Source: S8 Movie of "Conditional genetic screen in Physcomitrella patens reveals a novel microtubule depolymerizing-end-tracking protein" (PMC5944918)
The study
The authors screened the moss Physcomitrella patens for temperature-sensitive growth mutants, picked one gene from the screen, CLoG1, whose function was unknown, and study where its protein is in living cells and what it does.

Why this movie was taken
It is one of several short, high-magnification confocal sequences made to compare CLoG1 with individual cortical microtubules. It shows a small region of a caulonemal cell (subapical, according to the matching figure) in a wild type background line. Green is CLoG1 fused at its C-terminus to mEGFP, driven by a constitutive promoter; red is mCherry-alpha-tubulin, which labels microtubules. Single merged panel; both channels were background-subtracted and contrast-normalised, and red was also sharpened and smoothed. Original pixel size about 80 nm, so single pixels are visible. 65 frames, printed clock 0.0 to 83.2 s, so about 1.3 s apart if evenly spaced. Scale bar 1 µm.

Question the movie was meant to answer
Where, if anywhere, is the CLoG1 signal relative to a single microtubule and its ends, and does this change over time?

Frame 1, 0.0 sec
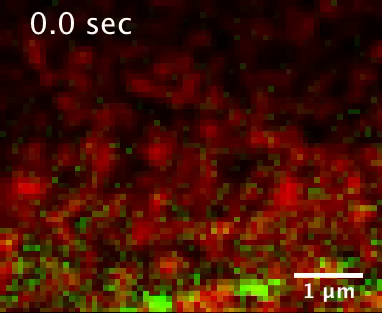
This is a few micrometres of cortex in a caulonemal cell, one of the elongated cells of a moss filament. Plant cells lack centrosomes, so cortical microtubules start at dispersed sites under the plasma membrane. In plants generally, their plus ends grow by adding tubulin dimers and switch abruptly to shrinkage, while minus ends are steadier or lose subunits slowly (about 1.4 µm per minute in Arabidopsis, PMC5443160). Proteins that follow growing ends, follow shrinking ends or coat the lattice affect these steps differently. Following CLoG1-mEGFP and mCherry-tubulin for 83 s, long enough for a microtubule to grow or shrink by micrometres, can therefore show which of these, if any, CLoG1 does.

At the start, no single microtubule can be traced with confidence. Tubulin appears as weak, broken patches, probably a mix of unpolymerised dimers, out-of-focus polymer and perhaps short segments; sharpening can make noise look like pieces of filament. CLoG1 rises about thirtyfold from one side of the field to the other, where a few compact, bright accumulations lie, some beside tubulin-rich patches. The signal does not drop beyond them, so they do not mark a cell edge. In the study's wider movie, CLoG1 likewise climbs from each flank, where the cortex curves out of focus, to the middle of the cell face, so the dim side here is probably the flank. Because a constitutive promoter drives CLoG1, some of the diffuse signal could be excess protein. Overlap in one frame cannot establish binding; the test is whether CLoG1 stays with a recognisable microtubule or end as it moves.

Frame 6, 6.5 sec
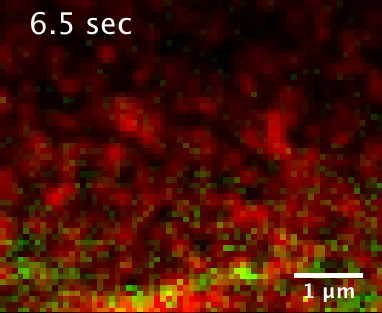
Some CLoG1 appears to be held in place toward the middle of the cell face, while no microtubule end can yet be followed. Two compact CLoG1 accumulations stay recognisable throughout, changing in brightness and outline; the one nearer the scale bar ends about a fifth of a micrometre further toward the flank. Freely diffusing protein would disperse in well under a second, so these pools are probably bound to something or clustered. From 1.3 s they overlap tubulin-rich signal, and by 6.5 s tubulin forms a stronger, patchy band running past both. That fits a microtubule or small bundle lying there, but a cluster next to out-of-focus polymer would look similar.

Elsewhere, tubulin patches are replaced from one frame to the next. A microtubule end typically moves only about 0.1 to 0.3 µm in 1.3 s, so this flicker is more likely noise, diffusing dimers or polymer crossing the focal plane than growth or shrinkage. The small CLoG1 displacement could be drift, so end-tracking remains untested.

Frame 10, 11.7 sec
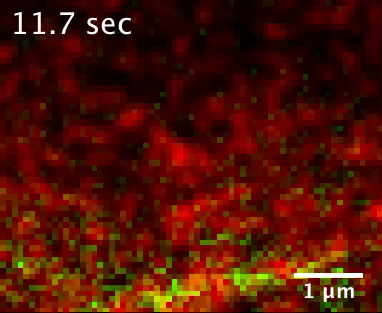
A single microtubule, or a small bundle, is probably now coming into view beneath the bright CLoG1 accumulations, with CLoG1 spread along it instead of confined to one end. By 10.4 s tubulin and CLoG1 together form a nearly continuous oblique band about 3 µm long that runs past the start of the scale bar, and at 11.7 s it is still recognisable but patchy. Its far part emerges at roughly 1 µm in 2.6 s, faster than plant microtubules usually grow, so polymer settling into the focal plane is likelier than elongation alone.

The CLoG1 accumulation beside the scale bar hardly moves. It stays compact until 9.1 s, then is drawn out along the band, which fits attachment to the lattice or to something beside it better than riding a moving tip. Toward the flank, an oblique tubulin streak recurs near the same place through 10.4 s with little CLoG1, so not all of the tubulin signal there is random flicker. Neither structure yet has an end that can be followed.

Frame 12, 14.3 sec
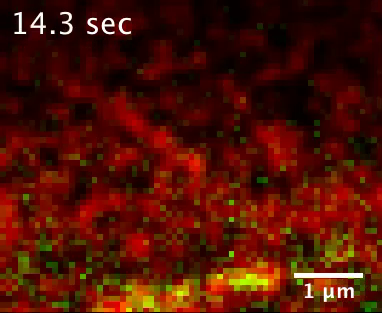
CLoG1 stays fixed on, or beside, one stretch of the bright band while the rest of its tubulin breaks up. The accumulation just short of the scale bar keeps its place from 11.7 to 14.3 s, and by the end it lies within a tubulin-rich segment about 1 µm long, with tubulin extending slightly beyond it at both ends. This favours lattice or stationary attachment over riding a moving tip.

The band's far part fades by about 1 µm in 2.6 s. That is fast even for a shrinking plant microtubule, and weak CLoG1 and tubulin remain near its former tip, so loss of focus or a gap in labelling is likelier than depolymerisation.

Toward the flank, tubulin now forms an oblique streak about 1.6 µm long, probably a microtubule, passing through a patch already present at 11.7 and 13.0 s. Most of its length appears within one frame, too fast for growth. It carries little CLoG1, so CLoG1 may not coat all polymer equally, though signal is weaker there.

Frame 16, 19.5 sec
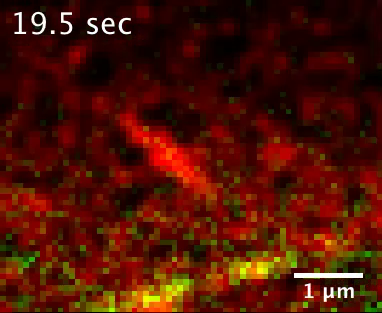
A microtubule, or a tight bundle, is now resolved on the flank side of the bright band, and it carries almost no CLoG1 above the scattered background. It is broken at 15.6 s but continuous from 16.9 s, and by 19.5 s it is bright and about 1.8 µm long, supporting the earlier reading of that streak as polymer. Its end nearer the band has advanced by roughly 0.3 µm since 14.3 s, slow enough for growth, although the filament also shifts slightly sideways. At its other end, a faint extension of about 1 µm appears at 18.2 s and is gone at 19.5 s, so focus or noise is likelier than assembly and disassembly. Neither end gathers a persistent CLoG1 spot.

CLoG1 meanwhile persists along the band in two stretches that keep roughly their places as tubulin brightness fluctuates. This strengthens the case for selective or local retention, perhaps on particular microtubules or at cortical sites beside them, though CLoG1 is brighter overall toward the middle of the cell face, which could exaggerate the difference.

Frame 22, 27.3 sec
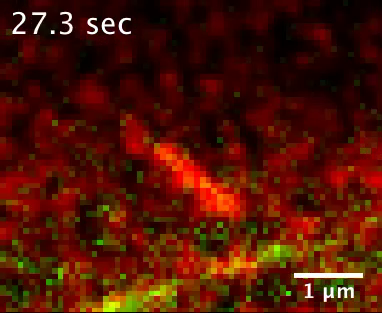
The flank-side microtubule is probably growing by adding tubulin at the end facing the bright band, without a lasting CLoG1 cap there. That end advances unevenly, by about 0.5 µm net from 19.5 to 27.3 s. This is roughly 4 µm per minute, slower than Arabidopsis plus ends (about 7) but faster than minus ends (about 1; PMC5443160). The opposite end fluctuates but leaves polymer near its old position, so assembly fits better than sliding of the whole filament, although the polarity remains inferred and a small sideways shift persists.

CLoG1 shows a small bright point partway along at 26.0 s, then a faint enrichment over much of the filament at 27.3 s. This slightly weakens the earlier picture of an almost CLoG1-free microtubule and hints at sparse lattice binding, but one frame could be noise. CLoG1 remains much stronger on the neighbouring band, where its outer limit extends by about 0.3 µm past the start of the scale bar, perhaps as polymer grows or comes into focus. The growing end is still about 0.6 µm short of that band.

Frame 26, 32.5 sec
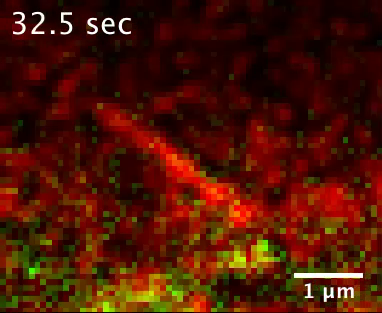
The flank-side microtubule probably keeps growing toward the band at a slow, uneven pace. Its near end gains about 0.2 to 0.3 µm by 32.5 s, within the jitter expected of so dim a tip, so separate steps and pauses cannot be told apart, and no CLoG1 cap forms. The filament now spans nearly 3 µm, but its far end brightens, breaks and rejoins between frames, so that gain is more likely returning focus or signal than assembly.

CLoG1 on this lattice stays as faint, changing patches without building up, so sparse binding remains possible but unproven. On the band, CLoG1 and tubulin form a sharp shared stretch at 28.6 s, which then breaks up, leaving a compact CLoG1-rich cluster with some tubulin. The outer limit of the band's CLoG1, furthest out at about 26 s, has drawn back by roughly 0.2 µm, which could be a shrinking end or a change of focus. The cluster now sits roughly 0.4 µm beyond the microtubule's near end. Because CLoG1 was already there before that end approached, tracking of this tip does not explain it. Contact between the two is not resolved.

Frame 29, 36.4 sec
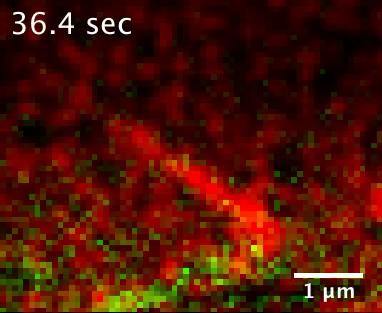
The flank-side microtubule's near end now reaches the zone where CLoG1 was already held on the neighbouring band. The end shows no further gain at 33.8 s, then moves about 0.4 µm by 35.1 s and 0.2 µm more by 36.4 s. That is faster than its earlier growth of about 3 µm per minute, and by 36.4 s the tip region is broader and angled toward the band, so polymer already there, or an arriving bundle partner, may account for part of the gain. The gap is no longer resolved, but contact is not proven. The far end drops back and partly returns, so it gives no evidence of net shrinkage.

CLoG1 appears more clearly on this lattice at 35.1 s, with a short bright patch just behind the advancing end, but most of it is gone by 36.4 s. This strengthens the case for sparse, transient lattice association more than for a stable cap. The band's outer CLoG1 cluster thins, reforms with tubulin and thins again, while its outer limit keeps edging back, so fixed retention is less certain there than in the main cluster further along the band.

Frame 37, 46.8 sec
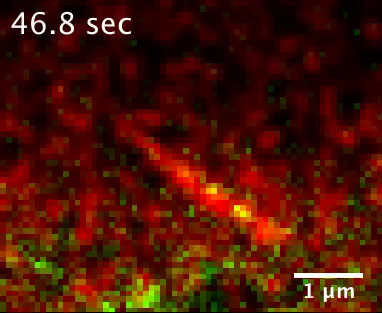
CLoG1 now appears repeatedly along the flank-side microtubule, while net growth of its near end stalls beside the band. At 40.3 s CLoG1 is enriched over the near third, with a bright point slightly behind the faint tip. The enrichment is patchier at 41.6 s and returns close to the tip at 42.9 s. At 46.8 s two bright points sit on the lattice, roughly 0.8 and 1.3 µm behind the end; the nearer one has kept its place since 44.2 s, though faint at 45.5 s. Alignment with tubulin in successive frames strengthens the case for real but patchy lattice association, some of it lasting a few seconds, although low signal could exaggerate the turnover. A stable end cap still does not form.

The near end reaches about 0.2 µm further by about 39 s, then falls back with no clear net gain, so a pause, small length changes or focus shifts are all possible.

On the neighbouring band, the main CLoG1 cluster stays put, but the outer limit of CLoG1 moves toward it by a further 0.3 to 0.4 µm. At 42.9 and 44.2 s a tubulin-rich stretch joins the two, so CLoG1 may be following a second, slowly shrinking end.

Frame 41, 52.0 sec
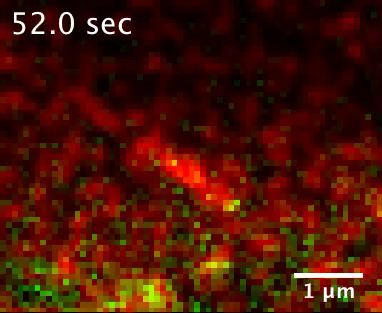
The flank-side microtubule has probably switched from pausing to shrinking at its band-facing end (a catastrophe), and CLoG1 now sits at that end. The tip holds until 48.1 s, though its tubulin dims, then retreats roughly 0.5 µm by 49.4 s and 0.3 µm by 50.7 s, before slowing. The loss of about 0.9 µm in 3.9 s, in order and from one end, is nearer to Arabidopsis plus-end shrinkage (about 19 µm per minute) than to minus-end shrinkage (about 1.4; PMC5443160), and strengthens the inferred polarity.

The CLoG1 point that was 0.8 µm behind the tip at 46.8 s stays almost in place while the end retreats to it. CLoG1 is about 0.25 µm inside the tip at 49.4 s and at its very edge by 50.7 and 52.0 s. It may be lattice-bound protein met by the shrinking end, or fresh recruitment there. The inward shift of about 0.1 µm by 52.0 s hints at tracking, but is only just resolvable. Further retreat should tell them apart.

On the neighbouring band, the outer CLoG1 has gathered into a compact spot by 50.7 s. The outer limit has come back about 0.9 µm since 26 s, near 2 µm per minute, while the main cluster has not moved. That fits a second, slower depolymerising end carrying CLoG1.

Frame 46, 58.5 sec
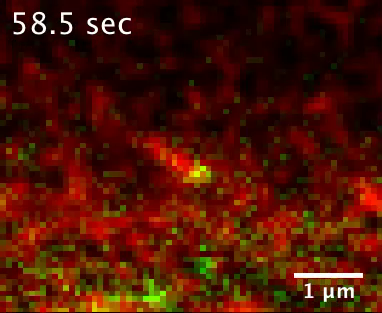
CLoG1 now follows the shrinking end of the flank-side microtubule. The band-facing end has retreated another 0.7 µm or so since 52.0 s, and CLoG1 stays at or just inside it in every frame, stepping back about 0.1 to 0.2 µm each time. That is roughly 6 µm per minute, slower than the first burst of loss. Stage drift cannot explain it, because the main CLoG1 cluster on the neighbouring band stays near its old site and the filament's far part, though fluctuating, does not retreat in step.

This answers the earlier doubt: a CLoG1 patch fixed on the lattice would have been left behind or lost. The spot fluctuates but has brightened by more than half since the tip reached it, as expected if lattice CLoG1 is swept up, or if more binds from solution. At 57.2 s faint tubulin extends about 0.4 µm beyond CLoG1, but is gone by 58.5 s, so brief regrowth is unproven. No comparable cap lasted during growth, so CLoG1 seems to prefer the shrinking state, though whether it drives or slows shrinkage is untested here.

The band's compact outer CLoG1 spot also moves 0.1 to 0.2 µm nearer the main cluster, although tubulin beside it is patchy, so its end is less certain.

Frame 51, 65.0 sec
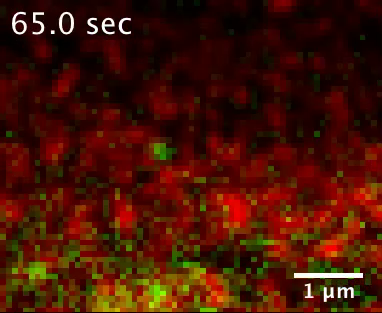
CLoG1 keeps riding the flank-side microtubule's band-facing end as it depolymerises. The CLoG1 spot retreats along the filament axis in every frame, mostly 0.1 to 0.2 µm at a time and about 0.65 µm in all, again close to 6 µm per minute. Tubulin remains on the spot's inner side through 63.7 s, so CLoG1 marks the disassembling tip itself.

The spot holds its raised brightness to 62.4 s, when it is still well above its level as the tip reached it, then dims by about a third by 65.0 s. A gain followed by a loss fits capture balanced by release, but the dimming may partly be focus, because the spot is moving into the fainter flank.

The far end has stayed near its old place on average, so the spot's advance alone leaves only about 0.3 to 0.4 µm of polymer by 63.7 to 65.0 s. At 65.0 s CLoG1 has no clear tubulin beside it; it may be sitting on a remnant too faint to detect, so complete disassembly is not yet proven.

On the neighbouring band the main cluster stays put, while the outer CLoG1 spot draws another 0.15 to 0.2 µm toward it. The second retreat is therefore slower than the first, and both carry CLoG1.

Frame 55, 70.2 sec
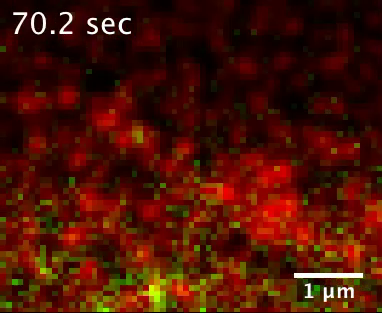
CLoG1 is still with the last traceable part of the flank-side microtubule, so the polymer had probably not fully disassembled when tubulin seemed absent at 65.0 s. At 66.3 s a short tubulin segment, about 0.3 to 0.4 µm, reappears on the spot's inner side. The spot retreats about 0.4 µm along the same path by 70.2 s and dims by nearly half, somewhat slower than before at 4 to 5 µm per minute. It now lies within about 0.1 µm of where the microtubule's far end had been, so little or no polymer can be left.

At 67.6 s tubulin instead extends about 0.5 µm from CLoG1 toward the band. That is too fast for ordinary regrowth and is gone by 68.9 s, so noise, a passing polymer or a trailing fragment is likelier than rescue. Still, with so little polymer visible, CLoG1's place at the exact tip is now less certain.

On the band, the outer CLoG1 spot moves in by about 0.3 µm and by 70.2 s can no longer be separated from the main cluster, which has stayed in place. Where it passed, CLoG1 has fallen to background and tubulin is dark, while both hold steady elsewhere on that side. That fits loss of polymer better than loss of focus. The broad tubulin patch near the scale bar at 70.2 s appears abruptly with little CLoG1, probably from a focus change.

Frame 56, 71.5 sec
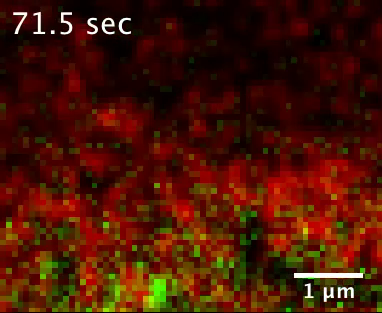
CLoG1 can no longer be seen at the end of the flank-side microtubule, and the polymer has probably gone with it. The spot that had followed the shrinking tip, already dimming at 70.2 s, is gone at 71.5 s. It was last seen about where the microtubule's far end had lain, so running out of lattice is the simplest reason for its loss. Weak tubulin about 0.5 µm long still lies on its inner side, but mostly beyond that former far end, so it is a doubtful remnant. If it were one, CLoG1 would have left before the polymer had fully disassembled. A single frame this dim could miss a weak spot, and local defocus is possible. The main CLoG1 cluster on the neighbouring band stays put, so CLoG1 signal was not lost across the field.

The broad tubulin patch near the scale bar changes shape and spreads by several tenths of a micrometre without resolving into a filament. That fits out-of-focus polymer better than assembly, and CLoG1 there remains scattered.

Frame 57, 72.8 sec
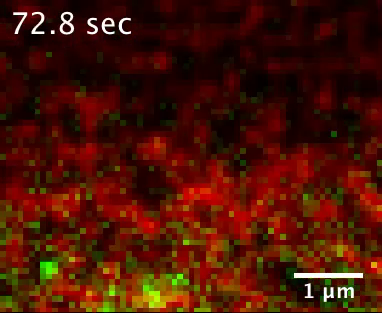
The flank-side microtubule can no longer be followed, and CLoG1 has not returned to where its end was last traceable. The weak tubulin seen there at 71.5 s is not recognisable at 72.8 s. Tubulin patches lie a few tenths of a micrometre further toward the flank and closer to the band, but neither has a clear end or a CLoG1 spot. A second frame without the spot makes a chance dropout of CLoG1 less likely, and complete disassembly more likely, though lost focus is still possible.

On the neighbouring band, the main CLoG1 cluster spreads to about 0.6 µm and overlaps tubulin, while another, fainter site further along, away from the scale bar, brightens in place. Both fit local retention with fluctuating signal. The broad tubulin patch near the scale bar breaks up within one frame, supporting unfocused polymer over a new microtubule.

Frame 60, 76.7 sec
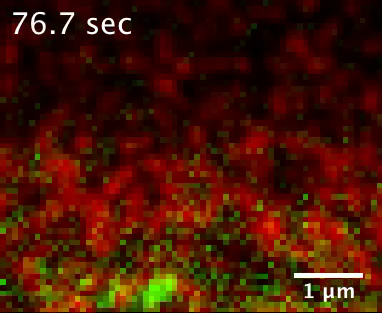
The flank-side microtubule has probably finished depolymerising or left focus, and no rescue is visible. Neither a regrowing filament nor a CLoG1 spot reappears along its path through 76.7 s. CLoG1 has now been missing there for five frames, so a brief dropout is unlikely. That fits CLoG1 needing a disassembling end to hold it, although whether it left just before or with the last polymer remains unresolved.

The main CLoG1 cluster on the neighbouring band persists independently. Spread out at 72.8 s, it is compact by 74.1 s and stays within about 0.1 to 0.2 µm of the same place, with a weaker accumulation roughly 0.6 µm further along, away from the scale bar. No CLoG1 spot is left on its scale-bar side, where the outer one had retreated to it. Tubulin overlap varies, and the main cluster carries little at 76.7 s, so a cortical site or out-of-focus polymer could be holding it. The other site that brightened at 72.8 s largely fades by 74.1 s, so that was no lasting recruitment.

Tubulin patches near the scale bar rearrange between frames without a traceable end, giving no new test of tip-tracking.

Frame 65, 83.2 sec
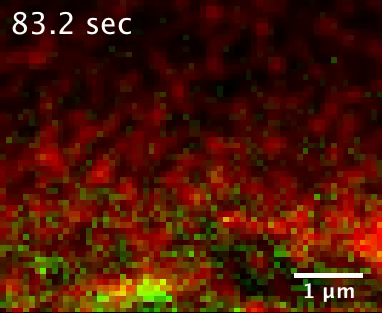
The flank-side microtubule does not regrow before the movie ends: neither a filament nor a travelling CLoG1 spot returns along its path through 83.2 s. This strengthens the case for complete disassembly, though loss of focus remains possible.

CLoG1 is still held in the main cluster of the neighbouring band. The cluster keeps within about 0.1 to 0.2 µm of its site while its tubulin overlap rises and falls, and by 83.2 s the two share a stretch about 1 µm long. Polymer may be returning to focus beneath a stable CLoG1 pool. Near the scale bar, a tubulin-rich patch recurs from 80.6 s with little CLoG1, but has no traceable end.

The movie's answer therefore rests on one clear microtubule and one probable second end. On the first, CLoG1 bound the lattice sparsely, formed no lasting cap during growth, then stayed with the end through roughly 20 s of shrinkage. On the band, CLoG1 drew back along a fixed line at about 2 µm per minute from about 26 to 70 s, as it would on a slowly shrinking end. That suggests recognition of disassembling tips, but this movie does not test whether CLoG1 alters shrinkage, and overexpression could exaggerate the binding.

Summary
Plant cortical microtubules turn over by adding or losing tubulin, mainly at their plus ends. Here one microtubule, or a tight bundle, became resolvable from 14.3 to 19.5 s, between the cell's flank and a CLoG1-rich band nearer the middle of the imaged face. Its band-facing end, probably the plus end, grew at about 3 µm per minute until 33.8 s, advanced faster to reach the band at about 36 s, then stalled, for about 1.3 µm net by 46.8 s. CLoG1 was sparse on the lattice at first, then appeared there repeatedly in patches from 35.1 s, without a lasting cap.

After 48.1 s the end switched to shrinking. It lost about 0.9 µm in 3.9 s and then about 6 µm per minute. CLoG1 sat at or just inside it from 49.4 s and retreated with it, to where the far end had lain, by about 70 s. The spot was absent from 71.5 s and no rescue was visible by 83.2 s, so complete disassembly is likely, though loss of focus remains possible. On the neighbouring band, a second CLoG1 front drew back by nearly 2 µm from about 26 to 70 s, probably on another shrinking end, until it met a main cluster that stayed fixed throughout.

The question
The movie answers this fairly clearly for one shrinking end, probably for a second, and weakly for the rest. CLoG1's place changed with the microtubule's state. During growth (19.5 to 36.4 s) it was faint on the lattice, with no persistent tip spot. During the stall it formed lattice patches, clearest at 40.3 and 46.8 s. From 49.4 to about 63.7 s it marked the retreating end. It was still near the last traceable polymer at 70.2 s, but its exact tip position was then uncertain. The far end gathered no lasting CLoG1. On the band, CLoG1 followed a slower retreat, with patchier tubulin beside it. With two events at most, inferred polarity, weak signal and a constitutive promoter, the movie cannot show how general this is, or whether CLoG1 alters shrinkage.

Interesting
1. Shrinkage slowed after CLoG1 reached the end, from about 14 µm per minute over the first 3.9 s to about 6. Arabidopsis plus ends shrink at about 19 (PMC5443160). CLoG1 might restrain disassembly, or the first step might include defocus. Confidence is low. Shrinkage rates could be compared in wild type, *clog1* mutant and graded-expression lines.

2. The tip spot began as a lattice patch that had kept its place since 44.2 s. It roughly doubled in brightness between about 50 and 62 s, then lost more than half by 69 s. Sweeping up of lattice protein or binding from solution could give the gain; release, or moving out of focus near the flank, could give the loss. Confidence is moderate for the rise, low for its cause. Bleaching the tip spot during retreat, or single-molecule imaging with purified proteins, would separate these.

3. CLoG1 on the band retreated at only about 2 µm per minute, nearer to Arabidopsis minus-end shrinkage (about 1.4) than plus-end shrinkage (PMC5443160). CLoG1 may therefore mark either kind of disassembling end. The retreat is fairly certain, because the main cluster did not move; that it is a minus end is a guess. Labelling plus ends with EB1 would test the polarity. The fixed main cluster could be a cortical site, unfocused polymer or overexpressed protein; oryzalin and tagging CLoG1 at its native locus would separate these.

